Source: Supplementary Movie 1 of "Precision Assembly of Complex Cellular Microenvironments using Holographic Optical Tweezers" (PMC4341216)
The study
The authors use holographic optical tweezers, an infrared (1064 nm) laser shaped by a computer-controlled hologram into several traps, to handle living cells and materials in culture. An operator clicks and drags in a software interface to change the hologram and so move the traps in real time, including in depth.

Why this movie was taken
It illustrates the basic handling of one cell type. The cells are mouse embryonic stem cells (the line used in the paper is CGR8) suspended in medium. The image appears to be plain brightfield, with no fluorescent marker; the traps themselves are not labelled. One view is shown at a time: three separate patterning experiments are joined one after another, so cells and fields may change at the joins. Playback is three times real speed; no clock or scale bar is visible in the two frames checked. The paper used a 40x objective for most patterning. Whether these cells were biotin-treated and in avidin (a cell-to-cell glue used elsewhere in the paper) is not stated.

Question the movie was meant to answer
How do individual suspended cells move and become arranged, if at all, when handled with the tweezers?

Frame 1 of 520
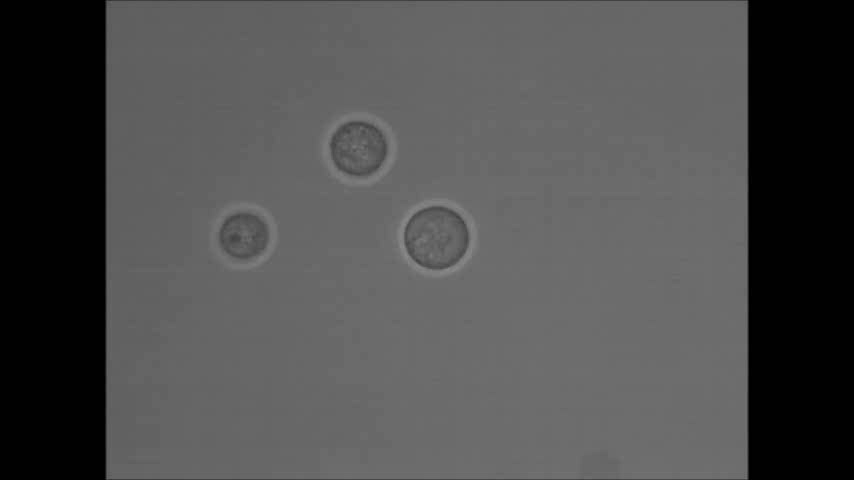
Three mouse embryonic stem cells sit apart in medium, each rounded into a near-perfect sphere because nothing is pulling on it. Without a substrate or neighbour to grip, cortical actomyosin tension and the membrane draw a cell toward the shape with least surface. In culture, these pluripotent cells normally bind one another through E-cadherin and grow as compact colonies, so the single-cell state here is artificial, presumably produced by dissociation.

The cells are unlabelled; protein-rich cytoplasm and organelles bend light more than the medium does, giving the crisp outlines and grainy interiors. That same refractive-index difference lets a focused infrared beam hold a cell, since light deflected by the cell pushes it back toward the focus. The experiment asks whether this force can carry whole cells against fluid drag and place them beside chosen neighbours.

At the start no cells touch, with gaps of roughly a cell diameter or more. The largest is about a third wider than the smallest, which could reflect cell-cycle stage, though slightly different depths may contribute. The smallest contains a compact dark inclusion of unknown identity. Smooth outlines without obvious blebs suggest intact cells, but do not prove viability. A still image cannot show which cells, if any, are trapped yet.

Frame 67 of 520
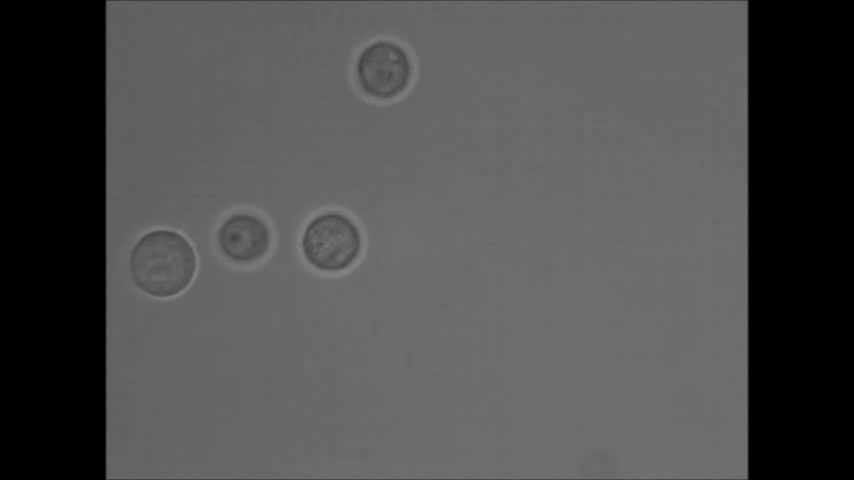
The stem cells are being carried through the medium one at a time, which fits optical trapping rather than crawling or flow. First the mid-sized cell moves down into the space between the other two; then the largest loops over both neighbours and settles on the far side of the smallest, about four of its own diameters from its start. The smallest stays almost still throughout, so a current sweeping all the cells is unlikely; it may be held by its own trap or resting on the surface.

The carried cells stay round, so any deformation by trap force and fluid drag is too small to see. The mid-sized cell's internal texture rearranges, probably because the cell turns. The largest cell's thinner halo suggests a slight change in depth.

A fourth cell creeps into view, then advances faster, perhaps after capture. The three lower cells now form a loose row with visible gaps, so there is no sign yet of adhesion.

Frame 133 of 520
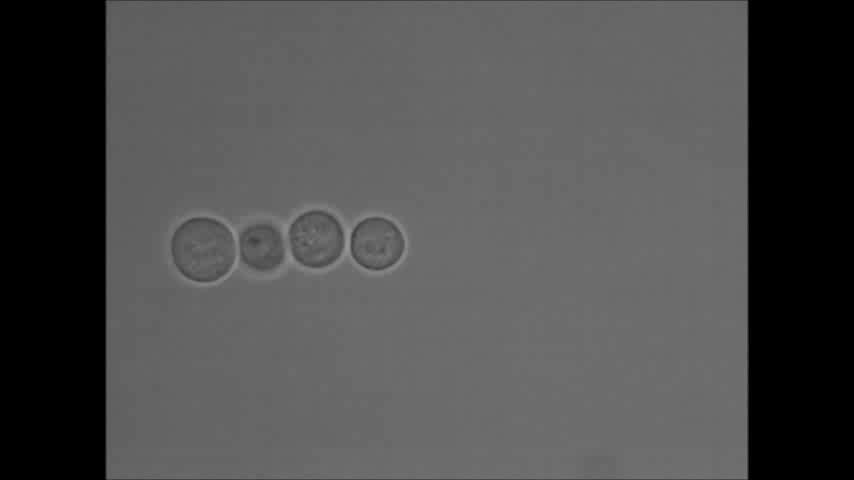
The four stem cells are being assembled into a compact row, probably with a separate trap holding each one. The fourth cell is first carried down to the open end and the largest is nudged into line. The row then holds with its gaps intact, so the cells are not drawing themselves together. Only afterwards do the cells converge from both ends, until their halos meet and they lie close to touching.

The smallest cell now shifts before any neighbour reaches it, which favours a trap over firm attachment to the surface, the alternative left open earlier. The fourth cell's thinner halo suggests that it has also changed depth.

Most outlines stay round, as expected if cortical tension resists gentle contact. The smallest looks slightly flattened beside the mid-sized cell, perhaps pressed, though overlapping halos or different depths could mimic this. In other work, E-cadherin contacts between such cells typically broaden over minutes; no such spreading is seen here. Proximity under optical force does not show adhesion.

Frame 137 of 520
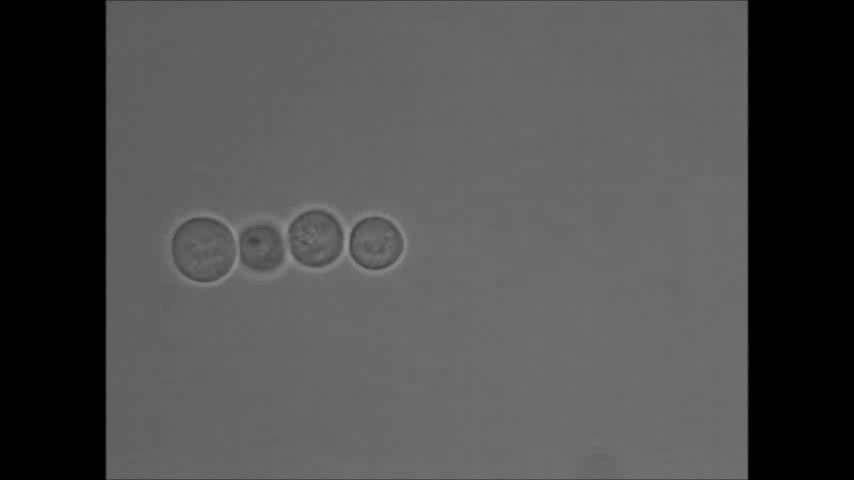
The row of four stem cells is holding still, with no clear change in arrangement or shape. At most, the end cells edge inward by a tiny fraction of a cell diameter, too little to call a separate step. The traps probably still set these positions, because untrapped cells would be free to drift, although so short a pause cannot rule out that the cells simply stay where they were left.

The inclusion in the smallest cell and the granules in its neighbours keep their positions, so the cells are not visibly rolling against one another. A bright seam still separates the mid-sized and fourth cells, and no boundary broadens or flattens further. Cadherin contacts would need longer than this to spread, so the lack of change says nothing about whether the cells can bind. A better test would be whether they stay together once the traps are moved or released.

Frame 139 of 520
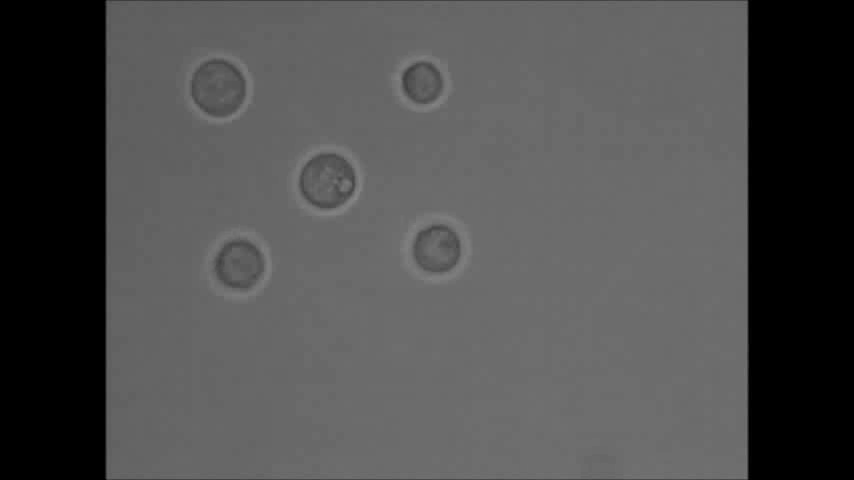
A new patterning experiment begins here with five separate stem cells, one near the middle of four others. The row of four did not break apart: the whole arrangement is replaced between consecutive frames, and the central cell has a clear, round inclusion that no earlier cell showed. The release test for adhesion therefore never came, and whether those cells had bound stays unanswered.

The new cells are again rounded and unattached, with gaps of at least about a cell diameter, too far apart for cadherins to link them. They do not visibly move over the first instants, so nothing yet shows which are trapped. The cross-like spacing could be a pattern already set by the traps or simply where the cells lay.

The central cell's inclusion is probably a vacuole or lipid droplet; it could serve as a marker of rotation if the cell is moved. Wider halos than in the row suggest these cells lie at a different depth relative to focus.

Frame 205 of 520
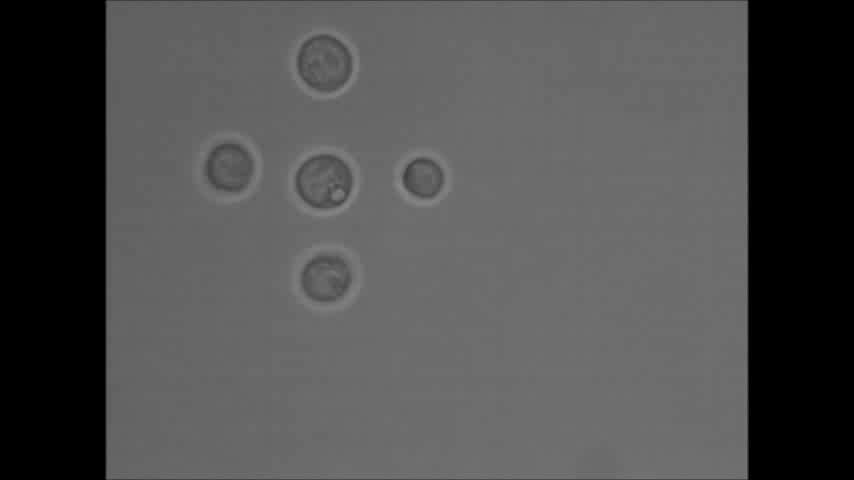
The four outer stem cells are carried around the central one as a group. After a brief pause they draw inward, circle clockwise by about 50 degrees, and draw in a little again, ending as an upright cross. Neither a current nor crawling would move four cells together in different directions around an almost stationary neighbour, so each outer cell is probably held in its own trap. That favours a pattern under optical control over chance spacing, the choice left open earlier.

The central cell stays in place but appears to turn the same way: its inclusion holds still while the others move straight inward, then shifts by roughly 30 degrees as they circle. Because the turn keeps step with the ring, organelles wandering inside the cytoplasm are an unlikely cause, and the clear gaps rule out contact. Medium dragged round by the neighbours is probably enough: a simple viscous-drag estimate for four spheres at this spacing, ignoring the chamber walls, gives a turn of about 0.6 of the ring's. Torque from the traps remains possible.

All five cells stay round and separate, so their arrangement reflects external force, with no sign of adhesion.

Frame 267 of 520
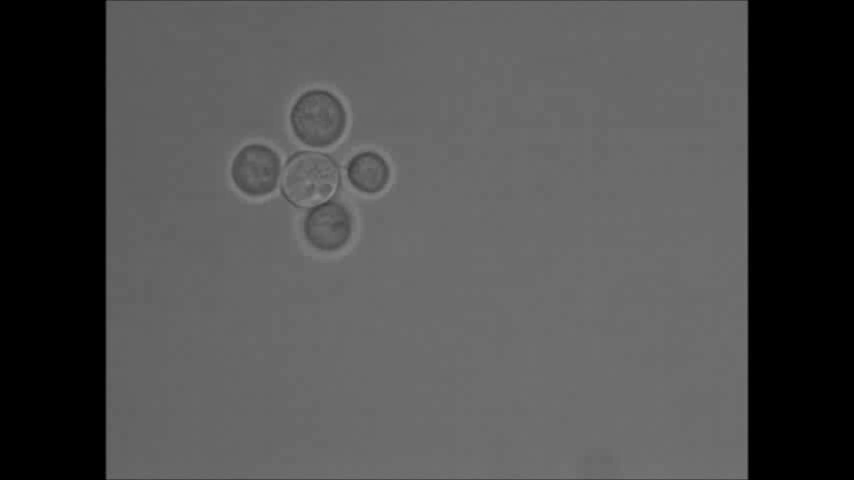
The operator first breathes the pattern in and out, then closes it around the central stem cell while shifting that cell in depth. The outer four draw inward, spread back to about the spacing they began with, and return to form a tight cross. This reversibility fits spacing set by traps, not attraction between cells. The ring also swings back counterclockwise by nearly 10 degrees, and the central cell's inclusion turns back by a similar amount, supporting a turn imposed from outside the cell.

During the final approach the central cell slides about a quarter of its diameter toward one neighbour. Its bright halo disappears, its body turns pale with a thin outline, and its inclusion flips from bright to dark. A change in depth relative to focus explains this best, probably because its trap was moved axially. Lysis is less likely, since outline and inclusions persist. The inclusion's opposite contrast to the cytoplasm hints at a lower-index vacuole rather than a lipid droplet, though defocus makes this tentative.

The central cell slightly overlaps the lower neighbour in projection, so apparent contact may be passing at different depths. A tiny pointed projection on the smallest cell, perhaps a bleb or debris, seems to reach the central cell's outline, though overlapping halos blur it. Narrow gaps remain elsewhere, and no boundary broadens, so adhesion is still undemonstrated.

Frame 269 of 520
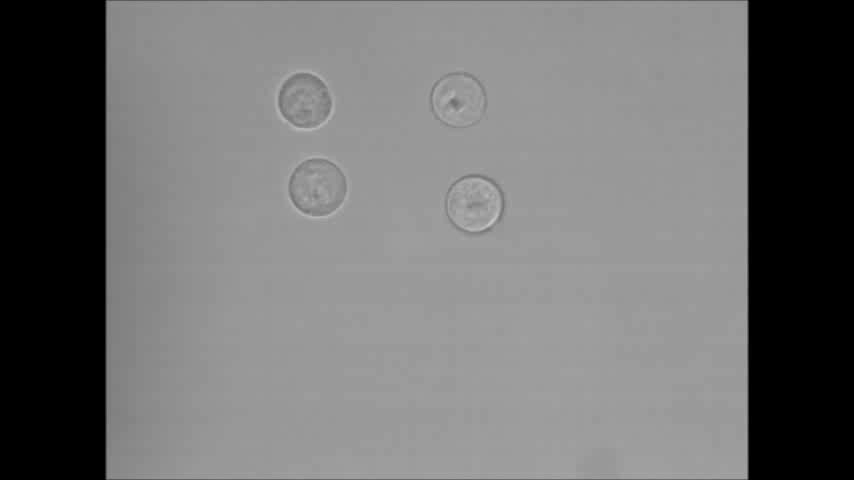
The third experiment begins with four different stem cells lying separately in medium. The cross did not come apart: it holds unchanged until the whole field is replaced between consecutive frames. Those five cells were never seen released, so the movie again leaves their adhesion untested.

The new cells are rounded and similar in size, with no obvious blebs. Gaps of about half to nearly two cell diameters rule out visible contact, and cell bodies this far apart could not be joined directly by cadherins. Their loose four-cornered layout could be a starting pattern of traps or chance; only movement will tell.

The four probably do not share one depth. One pair has bright halos around darker bodies, while the opposite pair is pale with dark rims, as expected if the pairs sit on different sides of focus. The dark inclusion in one pale cell is unidentified, but could reveal turning if that cell is carried.

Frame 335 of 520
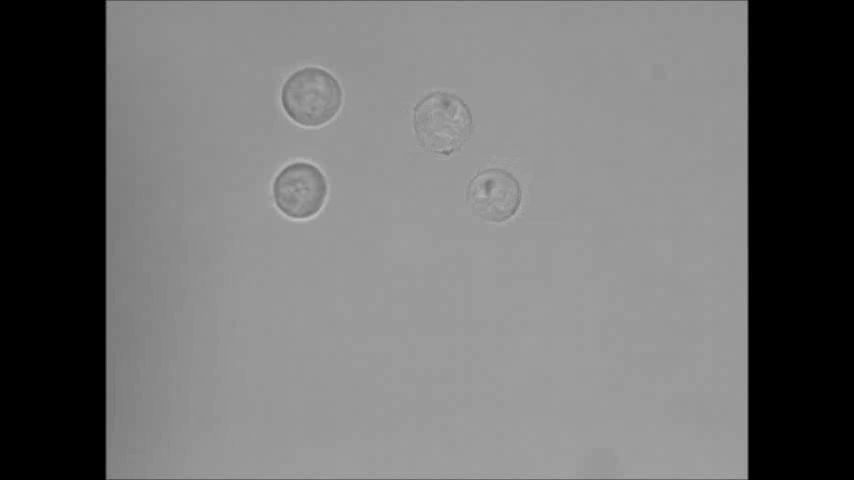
The operator swaps partners within each pair of stem cells, first one pair and then the other. In the first pair, the smaller cell swings across and down while its larger partner goes the opposite way and up; they settle before the second pair begins the same clockwise exchange, which is nearly finished here. Each pair stays almost still while the other moves, so independent traps fit better than a current and probably set the starting layout too.

The partners pass with clear gaps. In the second pair, the cell with the dark inclusion has travelled about 150 degrees around its partner, yet its inclusion stays on roughly the same side. Two cells stuck together and turning as one would have rotated it too, so these move as separate bodies.

The inclusion cell's outline fades before its swap, and its partner's dark rim thins during it, probably through depth changes. The partner probably rolls: as it starts to move, a dark internal patch appears off-centre, and a tiny dark projection slides along its rim from one side to the bottom. That projection could be a small bleb or attached debris.

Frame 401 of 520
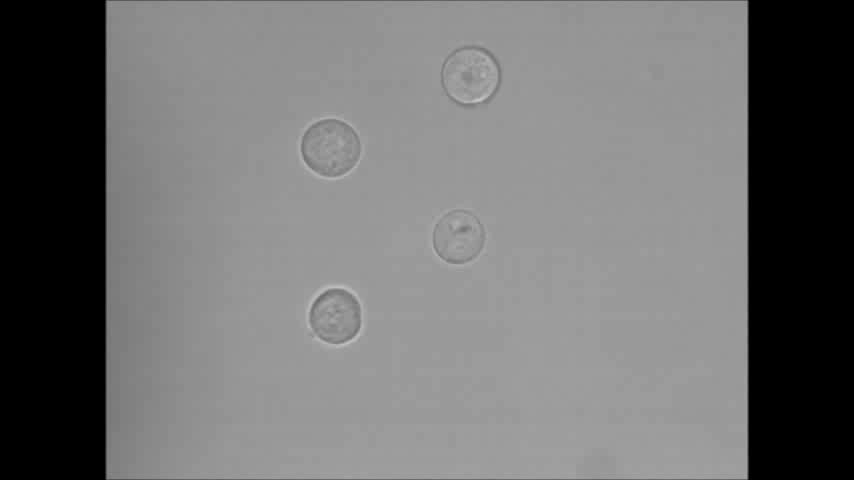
The operator now stretches each pair and staggers the four stem cells into a zigzag. The inclusion cell and its larger partner line up and move apart first, then stay nearly still. The other pair separates next and travels down together, placing its upper cell level with the gap in the first pair. Both pairs end with similar, nearly doubled centre-to-centre spacing, which fits programmed traps. Every cell moves away cleanly, so there is no sign of adhesion, though none had been in visible contact.

The larger partner probably rolls: its dark internal patch shifts from near the edge to the centre as the edge projection disappears. Its darkening rim also points to a depth change. The inclusion reorients even while its cell is parked, through cell rotation or internal movement.

The lowest cell shows a slightly flattened side with no neighbour pressing it, perhaps an intrinsic asymmetry revealed by turning. Slight flattening alone is therefore weak evidence of contact, including in the earlier row.

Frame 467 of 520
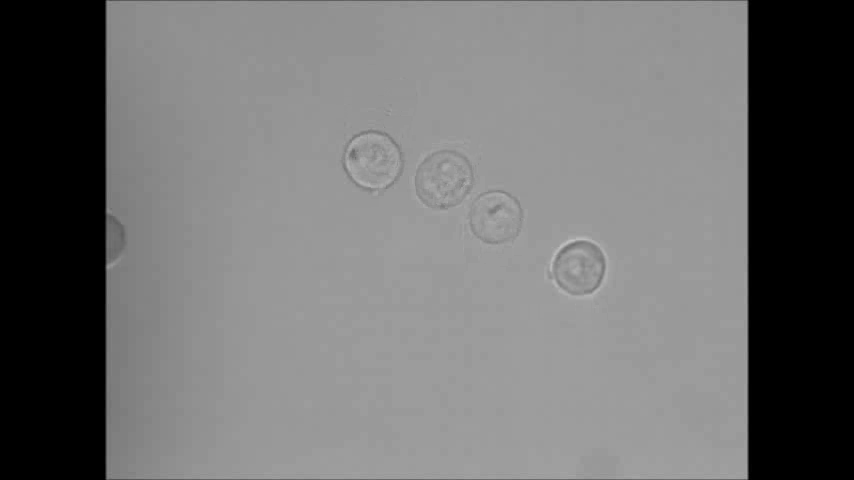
The operator slides one pair of stem cells into line with the other, then turns the resulting row of four counterclockwise about its middle. The pair crosses together while the inclusion cell and its partner stay put; the column pauses, then swings about 60 degrees, slowly at first. Opposite motions at its two ends again fit separate traps rather than a current.

The row is not a rigid, adherent chain. It bends slightly as it turns, its middle gap narrows while the last cell stays well apart, and the inclusion appears to rotate less than the row. The inclusion cell's larger partner also rolls: its dark patch returns to the edge and a tiny projection reappears, supporting the earlier rolling interpretation.

The two incoming cells also seem to move in depth. The larger loses its bright halo during the crossing and stays pale afterwards, while the lowest cell's halo fades, then returns, fitting a reversible depth change rather than damage. A probable fifth cell creeps in at the field's edge; it may be an untrapped drifter.

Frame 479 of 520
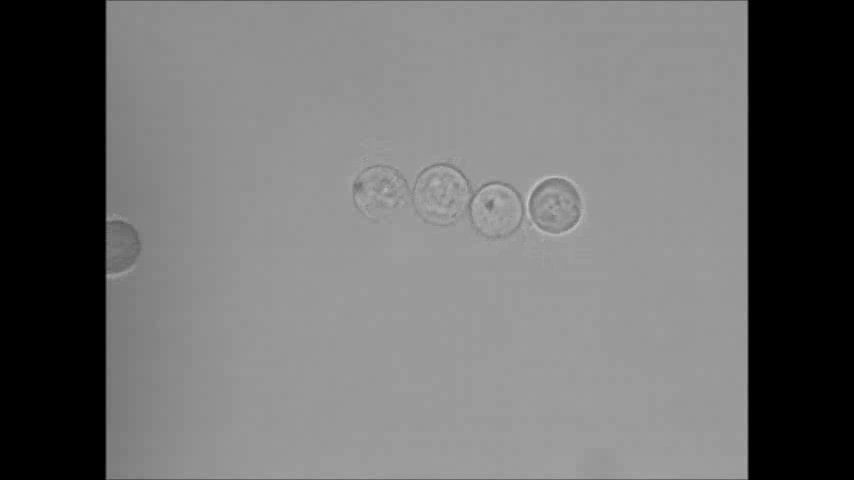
The operator tightens the row of stem cells, mainly by bringing in the isolated last cell, then carries on turning it counterclockwise until it lies almost level. That cell rises and closes most of its gap first, while the far-end cell edges inward. The ends then swing in opposite directions around the less mobile middle pair, slowing by the end. Separate traps explain this better than a current or mutual attraction, which would not turn the row.

The inclusion cell meets its larger neighbour in projection, while the end cells keep thin gaps. Outlines stay rounded and the row is kinked, so nothing yet shows adhesion or contact spreading. The cells are probably still at different depths, and some are changing depth: the last cell keeps a bright halo, the inclusion cell's dark rim strengthens, and the far-end cell's rim fades until its outline is faint.

The inclusion changes from elongated to compact, probably because its cell tilts or shifts depth. The fifth body, now clearly a cell, keeps drifting inward and down independently of the row, supporting an untrapped drifter in weak flow.

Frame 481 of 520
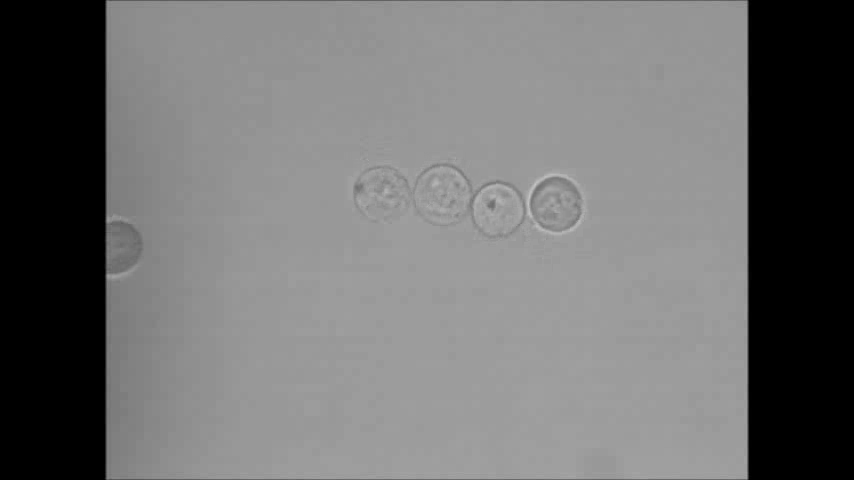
The row of stem cells is almost at rest, with perhaps the last trace of its counterclockwise turn: the bright-haloed end cell and the inclusion cell edge up while the opposite end cell edges down, each by only a few hundredths of a cell diameter. Opposite motion at the two ends fits traps finishing the turn, but it is close to the limit of what can be measured.

The row and the untrapped drifter also shift very slightly in the same direction. A small movement of the field could cause this, so the drifter's step here adds little evidence for flow.

The row stays kinked, its outlines stay round, and the inclusion keeps its compact form and position, so no cell visibly rolls. The inclusion cell and its larger neighbour still meet in projection without a broader or flatter boundary. The interval is too brief for cadherin contacts to spread, so adhesion remains untested.

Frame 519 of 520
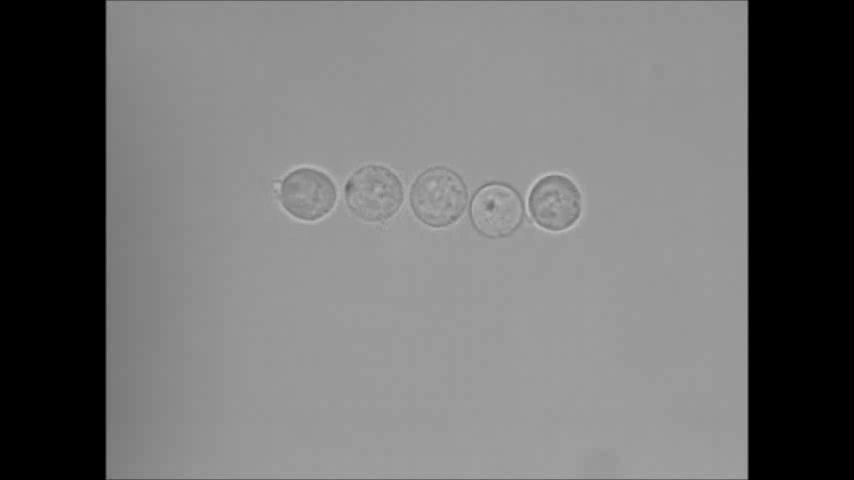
The operator appears to capture the drifting fifth stem cell and add it to the end of the row. It creeps inward and down at first, then reverses its vertical motion, accelerates toward the row and stops beside the end cell. The other four barely move as it approaches, so a sudden current is unlikely; the drifter label fits only until this probable capture. A small projection at its trailing edge, perhaps a bleb or attached debris, shifts upward around the rim, suggesting a slight roll.

Just as it arrives, the newcomer and the row step back together, away from the far end. The move is abrupt; the newcomer and its neighbour shift by over a tenth of a cell diameter, and the others by less the farther along they lie. An unequal step shared by all five fits traps being respaced when the pattern is updated, and not a shift of the field. The same step opens a sliver of gap between the inclusion cell and its larger neighbour, which had met in projection, and neither deforms. They are not firmly bound, though apparent contact could have been overlap at different depths.

The movie thus ends with five rounded cells in a row. Across all three experiments, arrangement follows external force, and lasting adhesion is never demonstrated.

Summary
The stem cells are suspended singly and behave as passive, rounded bodies. Cortical tension keeps them nearly spherical, and their higher refractive index than the medium lets focused infrared light hold them against drag. No clock is shown, so frame numbers stand in for times; playback is three times real speed.

In the first experiment (frames 1–137), three separate cells and a fourth arriving cell are carried into a row, then brought close to touching. In the second (138–268), four cells circle a central one by about 50 degrees, close in, spread back to their starting spacing, and close into a tight cross while the central cell apparently changes depth. In the third (269–519), two pairs swap partners' positions by about 341, form a zigzag by 401, then merge into a row that turns through 479. A drifting fifth cell is probably captured and added by 513, when the five cells step back together.

The cells show no crawling or clear spreading, and lasting adhesion is never demonstrated. The experiments change at abrupt joins, so release is never seen.

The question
The movie answers clearly that individual cells can be moved along separate paths and arranged into chosen patterns. The strongest evidence is opposite or selective motion: cells circling a nearly stationary neighbour (139–205), each pair swapping while the other stays still (269–341), and a row turning with its ends moving in opposite directions (445–479). Neither a uniform current nor crawling explains this.

It answers only partly how the cells are held, because traps are invisible and no trap-off control is shown. Depth control is inferred from changing contrast (252–258, and again in the row). Whether arranged cells bind or stay viable is not answered; frames 137, 267 and 519 show proximity only.

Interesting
1. A moving ring of cells turns the cell inside it without touching it. As the ring swung about 50 degrees, the central cell's inclusion turned about 30 degrees (170–199); when the ring swung back nearly 10 degrees, the inclusion followed (205–249). A simple drag estimate for four spheres at this spacing, ignoring walls, predicts about 0.6 of the ring's angle, so dragged medium could suffice. I am confident of the linked turning and moderately confident of the cause; trap torque is not excluded. Circling the ring around an untrapped cell, or a bead, would separate the two.

2. Some cells carry small edge projections (258–268, 335, 467, 519). These could be blebs, where membrane lifts from the cortex through dissociation or laser stress, or attached debris. Confidence in blebs is low. Membrane and actin labels with a viability dye, compared across laser doses and untrapped cells, would distinguish them.

3. Close neighbours do not visibly bind. The inclusion cell and its neighbour met in projection by 479–481, then showed a sliver of gap when the row stepped back (513–515). Dissociation may have reduced surface E-cadherin, contact may have been too brief, or the cells lay at different depths. I am confident about the gap, not the explanation. The 66-cell structure in the companion movie was stabilized with avidin–biotin and then a hydrogel, so it does not show that native adhesion is enough. Three-dimensional imaging of labelled E-cadherin, varied contact times and trap release, with and without calcium, would test this.

